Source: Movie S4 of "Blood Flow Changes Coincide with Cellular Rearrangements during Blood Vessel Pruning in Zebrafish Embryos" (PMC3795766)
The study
The authors film developing eye blood vessels in living, anaesthetised zebrafish embryos during the second day of development, to learn how endothelial cells behave as the young network is remodelled.

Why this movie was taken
It follows endothelial nuclei in the cranial division of the internal carotid artery (CrDI) and its neighbours. The file has no descriptive caption; the text and colours match Tg(kdrl:H2B-EGFP); Tg(kdrl:Hsa.HRAS-mCherry) embryos, apparently without further treatment. Green is histone-tagged EGFP in endothelial nuclei; red is mCherry on endothelial membranes, outlining the vessels. Single merged panel. Labels in the first frame mark the CrDI (arrowhead) and the nasal ciliary artery, NCA (arrow). The related figure is a lateral view, anterior left, with stills from 37 to 45 hours post fertilization; the movie's exact start and end are not stated. The methods give one confocal stack every 15 min at 28.5°C. No clock or scale bar is visible in the frames supplied.

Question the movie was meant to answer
What happens to the individual endothelial cells and nuclei of the CrDI over these hours?

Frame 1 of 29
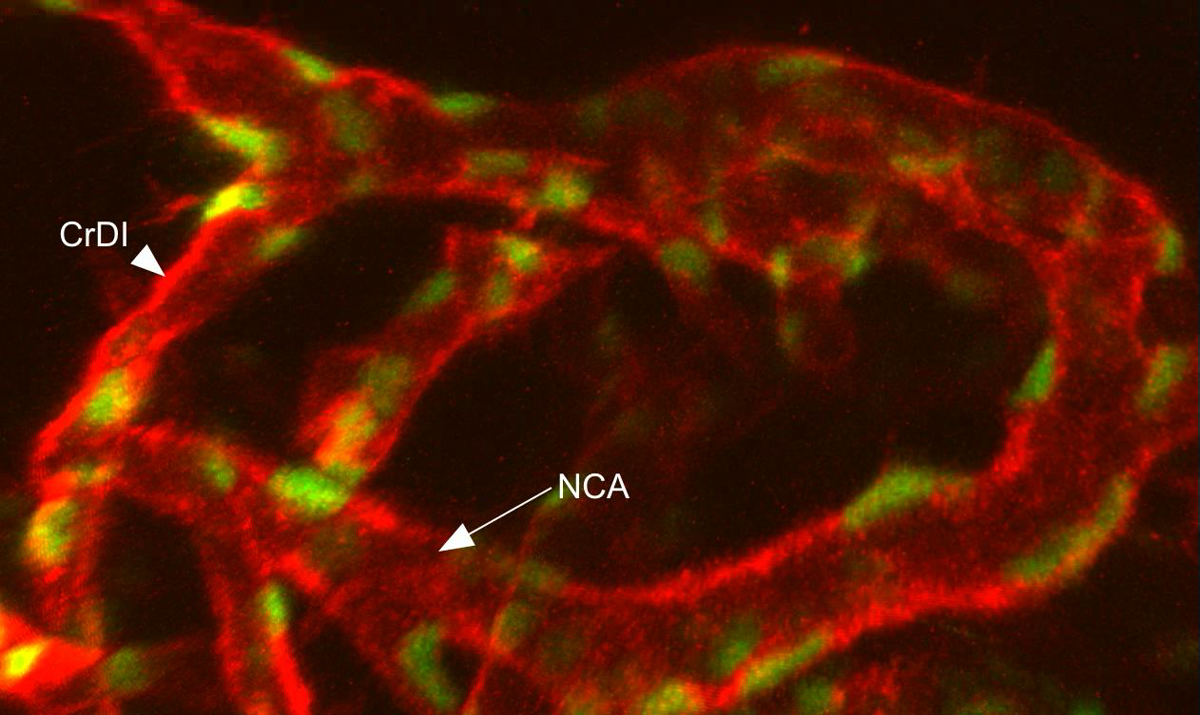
The endothelial cells here form a young network of eye vessels. The labelled segment of the cranial division of the internal carotid artery (CrDI) runs from a broad vessel down to a junction where the nasal ciliary artery (NCA) joins from the side, and a further limb continues beyond it. In other work the CrDI grows up from the carotid side to meet the primordial midbrain channel and the NCA joins it later (PMC5405983), so that limb is probably the feeding side. Each tube is a thin cell sheet around a lumen. Membrane mCherry outlines the walls, while H2B-EGFP marks chromatin, so each nucleus reports where a cell is and would reveal division or fragmentation.

Such early networks carry redundant routes. In other vascular beds, weak connections are lost mostly when cells migrate into neighbouring vessels (PMC4401649), and sometimes when they die (PMC6031709). Flow itself is not visible.

The CrDI is a continuous connection, and its bright walls flank a dimmer interior, suggesting an open lumen. Only about three nuclei clearly belong to it: one near the NCA end and two near the broad vessel, leaving stretched cytoplasm between. They look smooth, with no sign of mitosis or apoptosis. Thin protrusions beside the outer nucleus suggest motile cells, and a faint patch of endothelial membrane lies just beside the CrDI, probably at another depth.

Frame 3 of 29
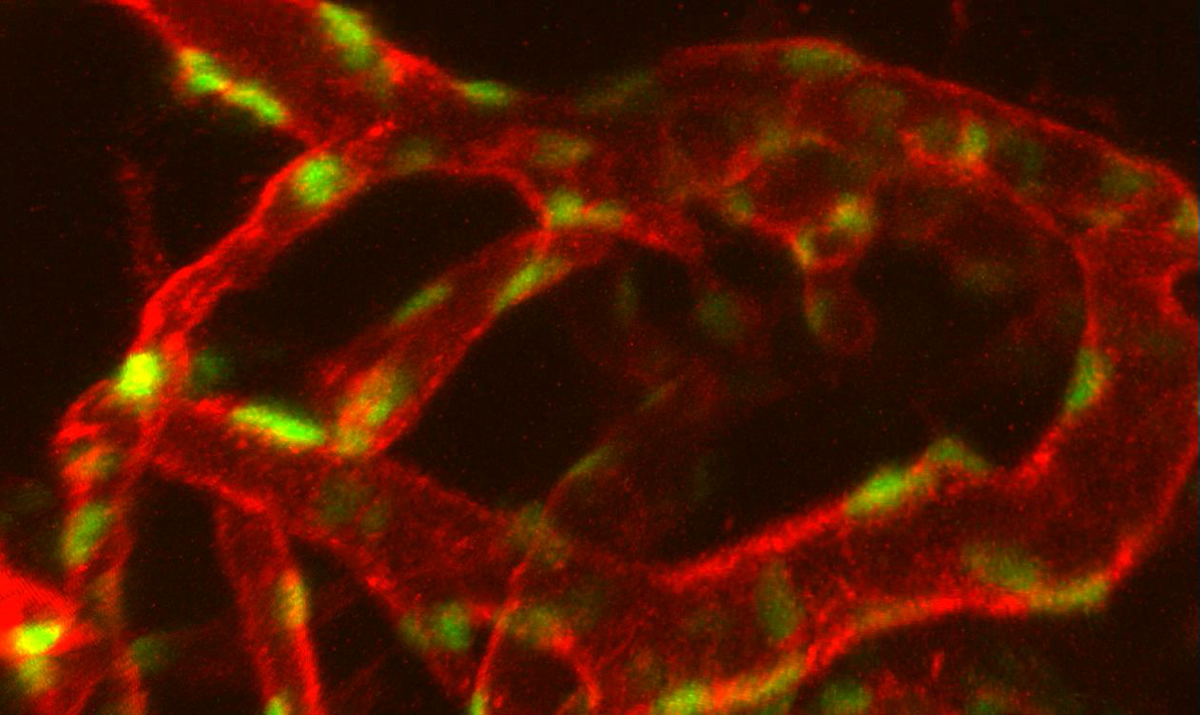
The CrDI is beginning to narrow while it stays continuous. Its endothelial walls draw somewhat closer, the middle slimming by roughly a quarter or more, but they still enclose a dim interior along most of the segment, so the lumen is not yet lost. The NCA keeps its broad, dim interior. Falling pressure or flow is a possible cause, perhaps with cells rearranging their junctions around a smaller tube; flow is not visible, so temporary constriction or a turn of the vessel remains possible.

The cells' nuclei now sit mainly toward the two ends. One stays beside the NCA junction and looks rounder and brighter, while another lies near the broad vessel, leaving thin cytoplasm between them. The outer of the two nuclei first seen there has probably moved onto the broad vessel, where two nuclei now lie in a row at the corner, but its identity is uncertain because the whole network also drifts. The NCA-end nucleus shows no fragmentation or mitotic figure, so its compact shape is not evidence of death. The thin protrusions beside the outer junction are barely evident, consistent with retraction.

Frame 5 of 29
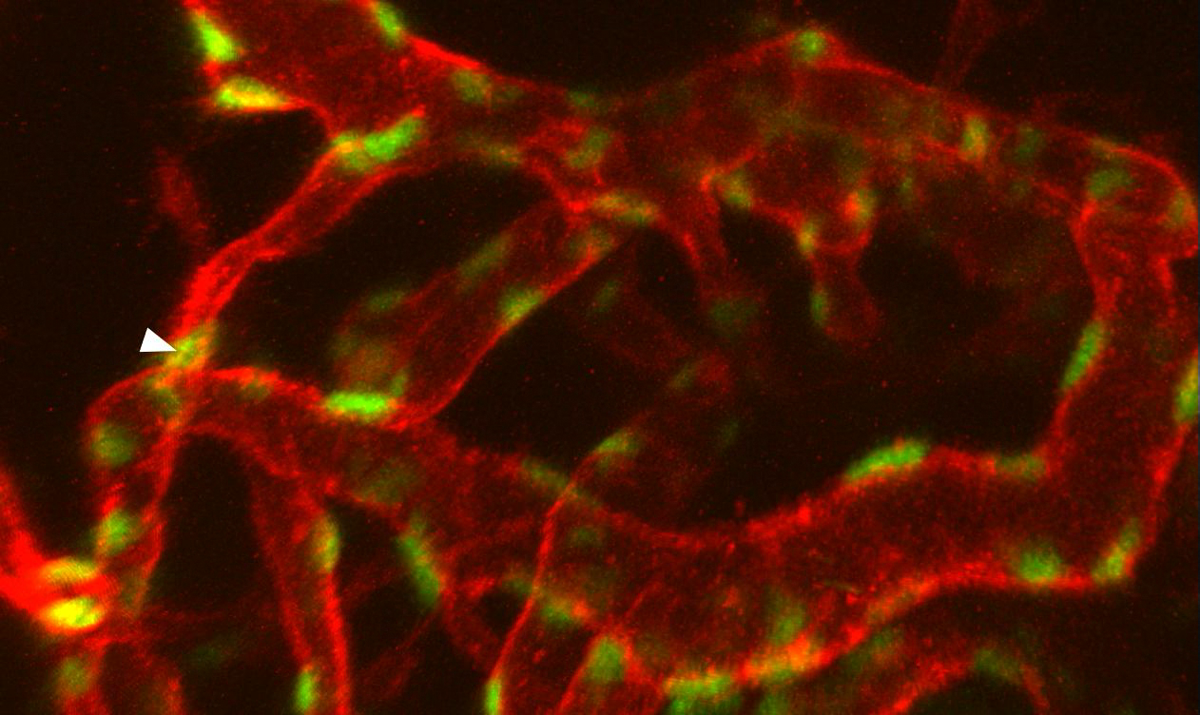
The endothelial cells of the CrDI are shifting toward its ends while the tube between them stays intact. At the NCA end, the nucleus the authors now mark with an arrowhead has settled closer to the junction with the NCA, even allowing for the drift of the whole network. It has gone from round and bright to oval and dimmer, without fragmenting, so the chromatin is not condensing as it would in apoptosis. The cell is probably flattening or turning as it moves, though a change in depth could also dim it.

At the opposite end, a nucleus has slid up into the junction, where the nuclear signal stretches along the wall of the broad vessel; it could be one long nucleus or two overlapping ones. Both movements suggest migration out of the CrDI, although neither cell has clearly left.

Narrowing is uneven: toward the broad vessel the walls still enclose a dim interior, while the half nearer the NCA is slimmer and filled with membrane signal. Collapse may therefore be starting at that end.

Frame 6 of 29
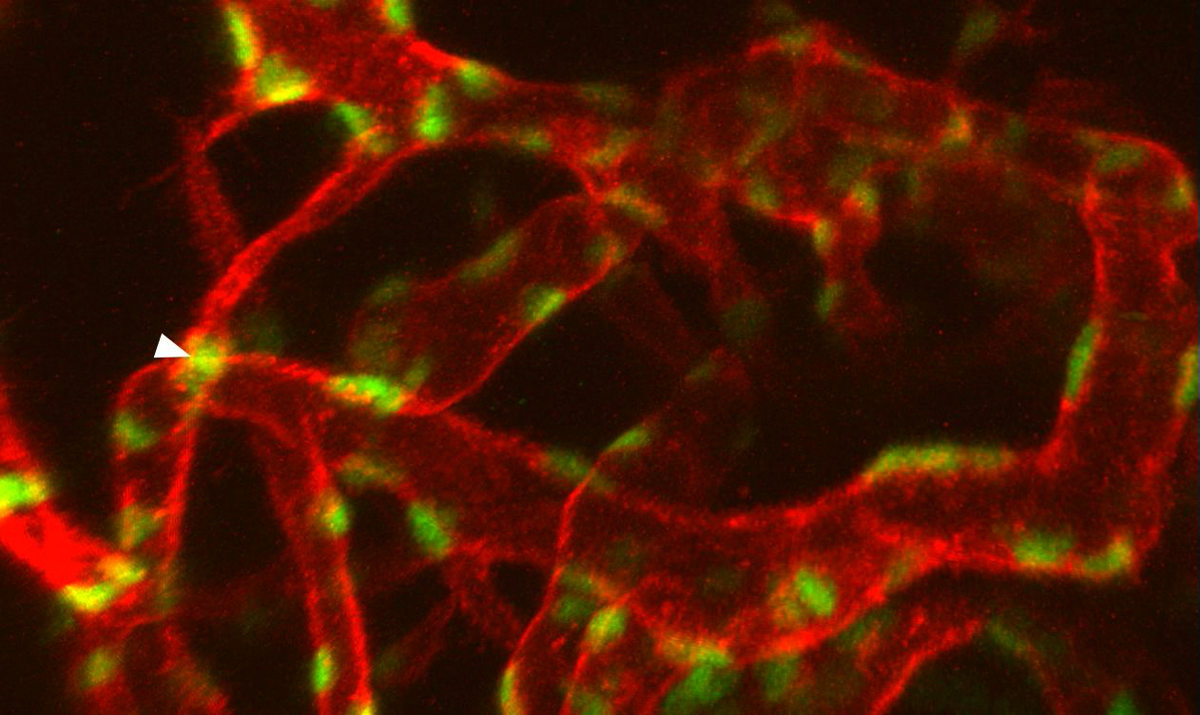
The marked nucleus has now reached the junction where the CrDI meets the NCA, so its cell is probably leaving the segment. Allowing for network drift, it has moved from the neck of the CrDI to the junction itself, becoming compact but not fragmenting. Its membrane still merges with the CrDI, so it has not clearly detached.

At the opposite end, the stretched nuclear signal has resolved into separate nuclei on either side of the junction, the brighter one farther along the broad vessel. It was therefore probably two overlapping nuclei; no mitotic figure supports a division. The CrDI itself narrows sharply within a frame: the half toward the broad vessel, until now the wider part, loses about a third of its calibre or more, consistent with lumen collapse spreading along it.

The faint membrane patch beside the CrDI has brightened and now joins a process from the broad vessel, making an endothelial strand with fine protrusions. Its outline stays dimmer and softer than the CrDI, and a faint haze with a dim nucleus lies in line with it on the CrDI's other side, so it probably passes at another depth and has just connected to the broad vessel, rather than being a sprout aimed at the CrDI.

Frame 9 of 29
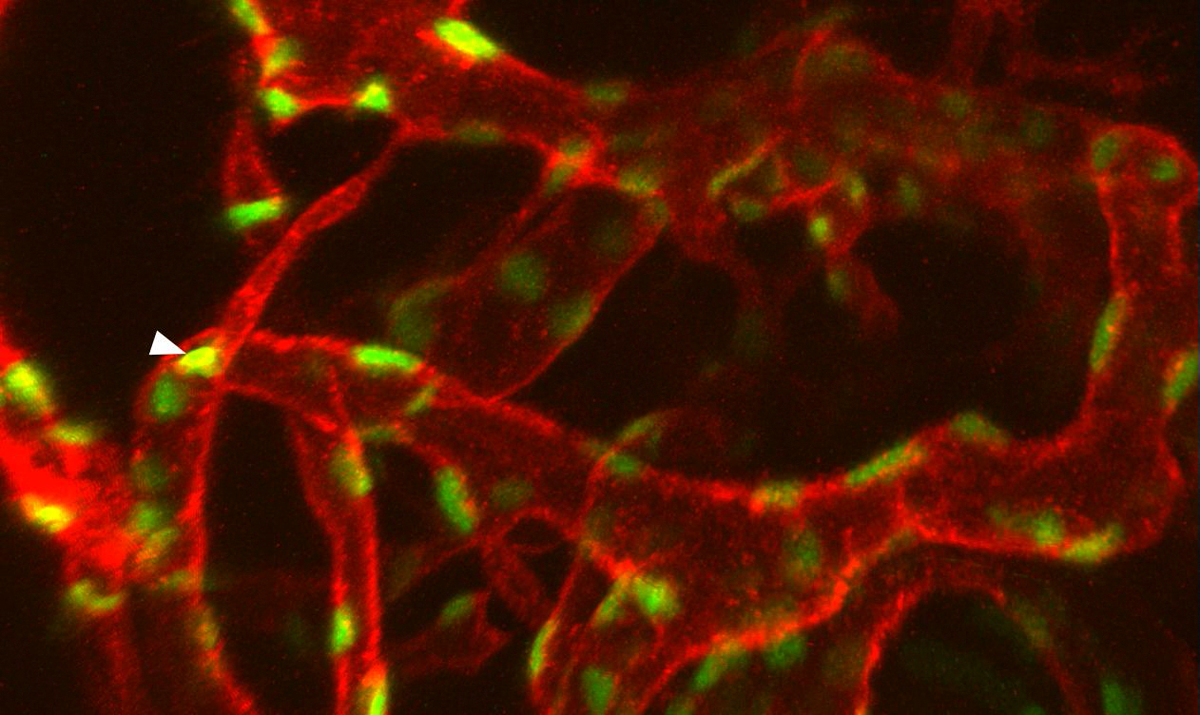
The marked cell's nucleus leaves the CrDI for the wall just beyond the junction, as expected if the segment is losing cells by migration. It slips past the foot of the CrDI within about a frame, then settles as a compact oval on the limb that continues beyond the junction, opposite the NCA, roughly halving its distance to a dimmer nucleus there, a shift that network drift cannot explain. It stays whole, arguing against death. A nucleus can move before its cell does, so this does not show that the cell has left.

The CrDI is now spanned by membrane without an obvious nucleus of its own. It remains continuous, but collapse is not simply spreading from the NCA end: the broad-vessel end has become the thinnest part, while a wider stretch in the middle may hold residual lumen, possibly closed off from flow.

A bright, bar-shaped nucleus appears in the neighbouring strand, as the dim nucleus seen behind the CrDI a frame earlier disappears. It is probably that nucleus arriving from a greater depth, though a metaphase plate would look similar. Below it the strand's membrane becomes very faint where it nears the CrDI, so contact is not shown.

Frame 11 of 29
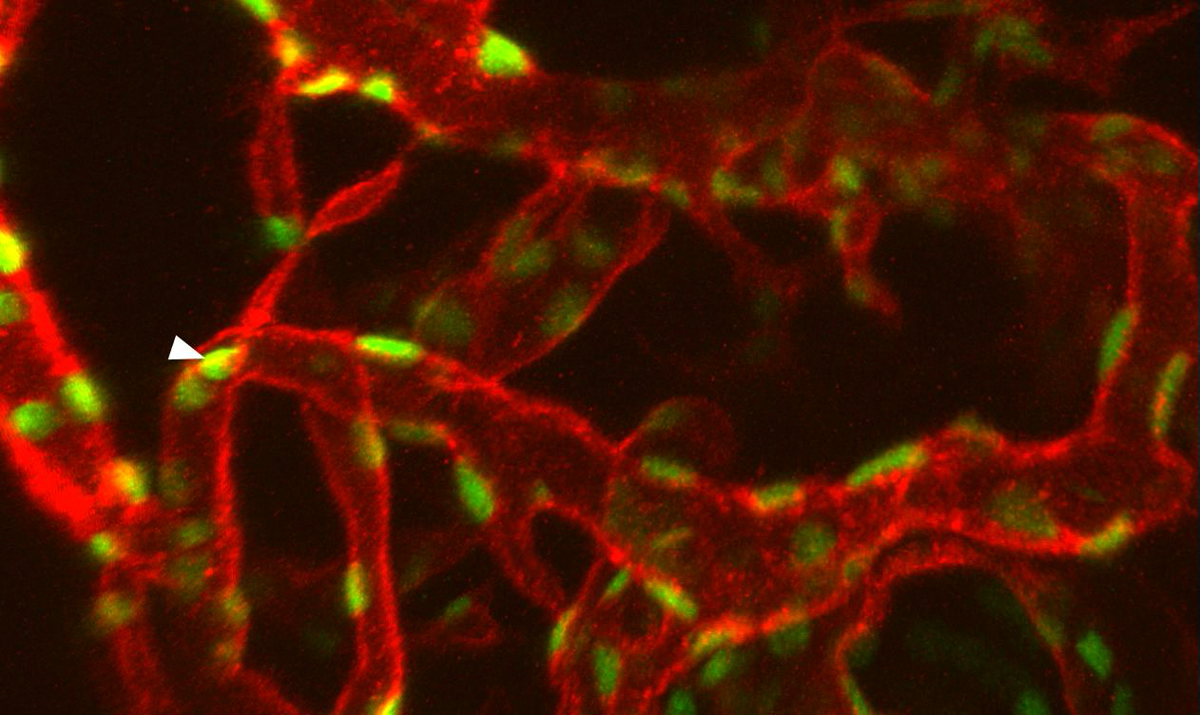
The CrDI's remaining lumen now looks broken into an isolated pocket, as expected when a tube collapses unevenly and fluid is trapped between sealed stretches. The mid-segment walls bow around a dim, spindle-shaped space. On the broad-vessel side it tapers to a fine thread, and toward the NCA it narrows to a sharp waist followed by apposed membrane. The segment is still physically connected but probably no longer carries through-flow, although flow itself remains unseen.

The neighbouring strand now reaches the CrDI's outline at that waist. Its nucleus, earlier bar-shaped, becomes rounder and loses more than half its brightness without paired daughters, which makes metaphase unlikely and fits a nucleus turning and sinking deeper. The strand may therefore be passing behind the CrDI; adhesion at the waist cannot be excluded.

The marked nucleus holds its place beside the dimmer nucleus on the limb beyond the junction and stays intact. Its cell may be settling there or may still span both vessels.

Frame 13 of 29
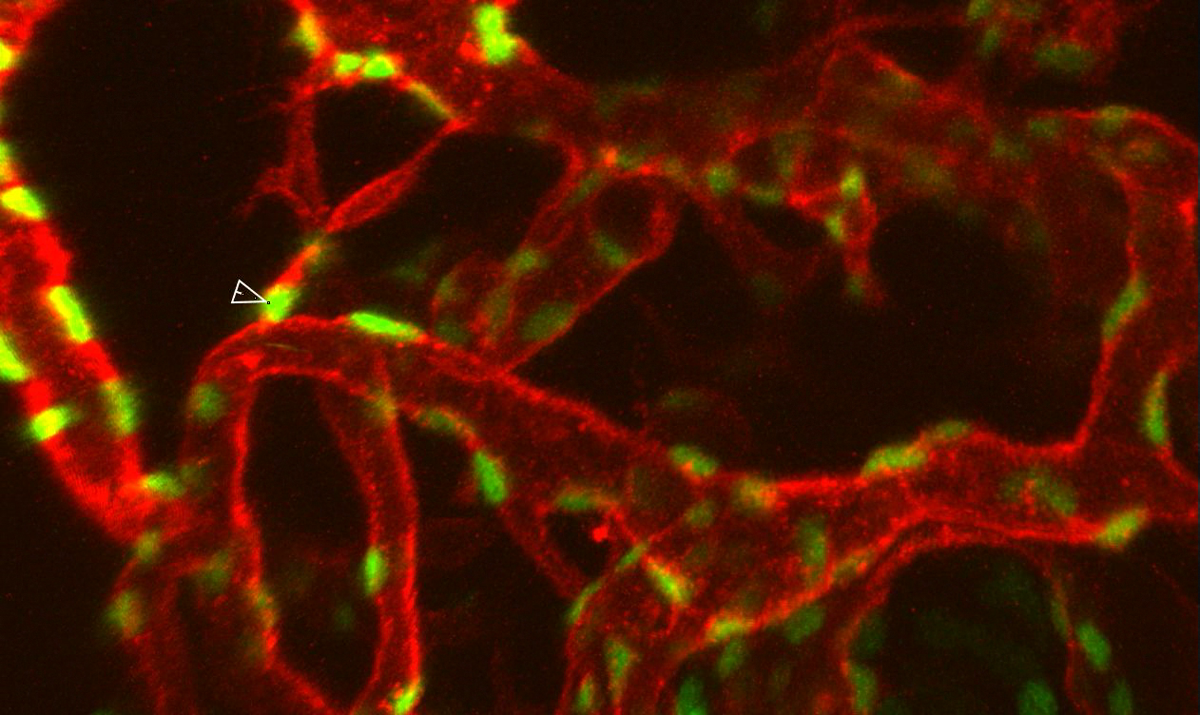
The marked cell reverses, its nucleus passing from the wall beyond the junction back into the CrDI. The nucleus first stretches through the CrDI foot as a narrow, two-lobed body, then rounds up as one bright oval just outside the NCA wall, leaving only the dimmer limb nucleus behind. At about 15 min per frame, this takes roughly half an hour. Its total H2B-EGFP signal stays similar, so one nucleus squeezing through a tight neck fits better than division, apoptotic fragmentation or a swap of nuclei. The cell probably spanned both vessels all along, letting its cytoskeleton pull the nucleus back.

The strand's nucleus also moves past the waist and appears to lengthen along the same CrDI stretch, but it keeps dimming as it does so, so it may simply be passing behind the CrDI rather than joining it. Fine protrusions fan from the strand near the waist, showing active motility. The mid-segment pocket persists, so regaining a nucleus has not visibly reopened the tube.

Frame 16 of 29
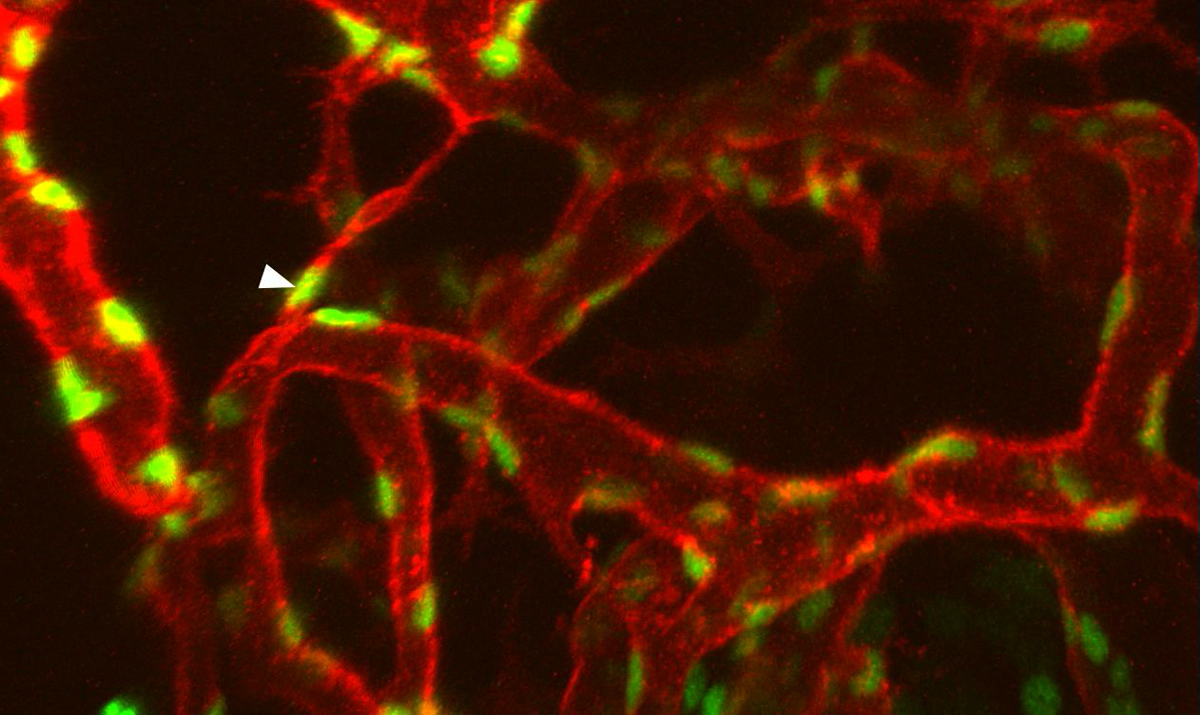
Two endothelial cells now crowd the foot of the CrDI from opposite sides. The marked nucleus stays whole and lengthens along the CrDI axis, edging slightly away from the NCA wall, which draws up into a cone beneath it. Meanwhile a second, elongated nucleus, belonging to the NCA itself rather than the dimmer one on the limb, slides along the NCA wall toward the foot, halving the gap in about 45 min even though network drift carries the vessel the other way. Nuclear traffic here is therefore not simply out of the CrDI.

The strand's dim nucleus reappears in its tip and continues to fade, while its protrusions stay active. The strand's outline meets the CrDI, but dim membrane also extends beyond the CrDI toward the NCA, so the strand is probably crossing behind it.

The lumen pocket shortens and the thread toward the broad vessel lengthens, consistent with trapped fluid being lost and continuing collapse, yet the CrDI remains unbroken.

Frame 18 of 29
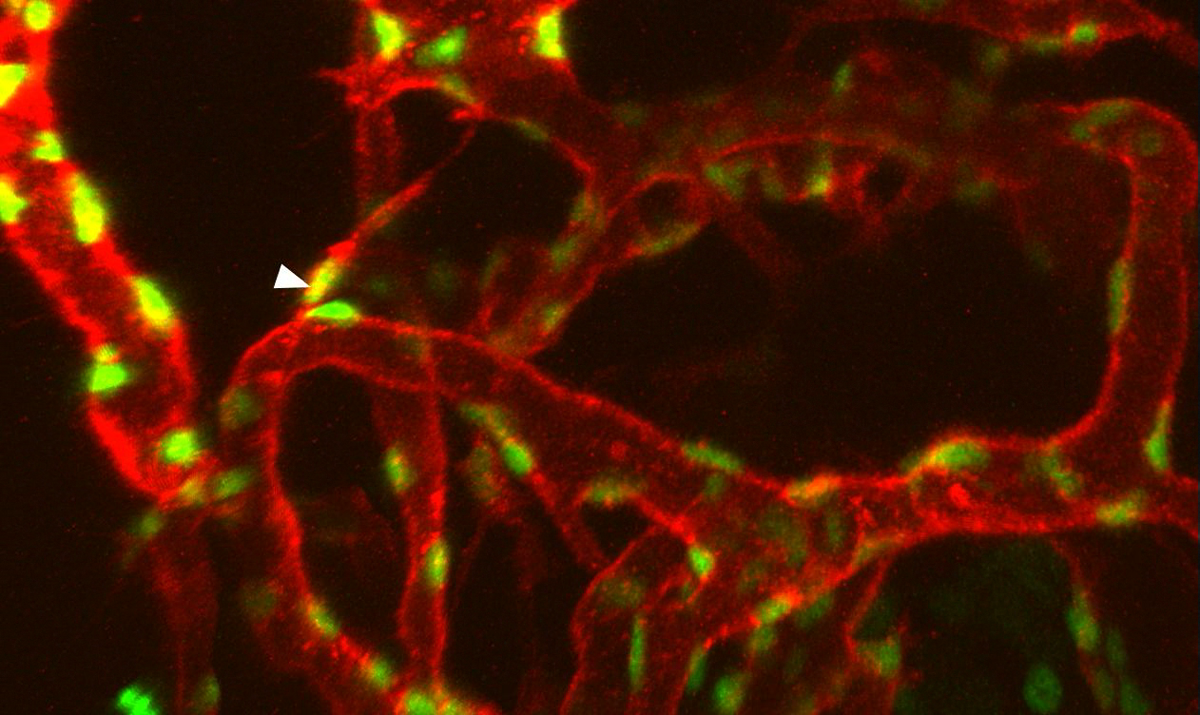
The CrDI is close to separating from the broad vessel, as its link there thins to a faint strand. The thread is still distinct one frame earlier, then dims sharply, and the cone of vessel wall it was pulling out rounds back, leaving a small spiky corner. That recoil suggests tension is being lost as junctions and membrane are withdrawn, though a faint continuity remains, so I would not call it severed. The mid-segment pocket has narrowed to a sliver, supporting the idea of trapped fluid being lost.

Membrane now gathers brightly just beyond the marked nucleus, as expected if its cell is drawing its body toward the NCA. The nucleus itself stays whole and near the foot. The NCA nucleus keeps sliding against the drift and shortens into a compact wedge directly beneath it, probably held at the foot where the two cells meet. Neither nucleus fragments, so nothing yet shows cell death.

The neighbouring strand has widened into a small tube with two walls and a dim interior. It runs behind the CrDI toward a faint web on the other side, so it looks like a separate, deeper vessel maturing as the CrDI collapses.

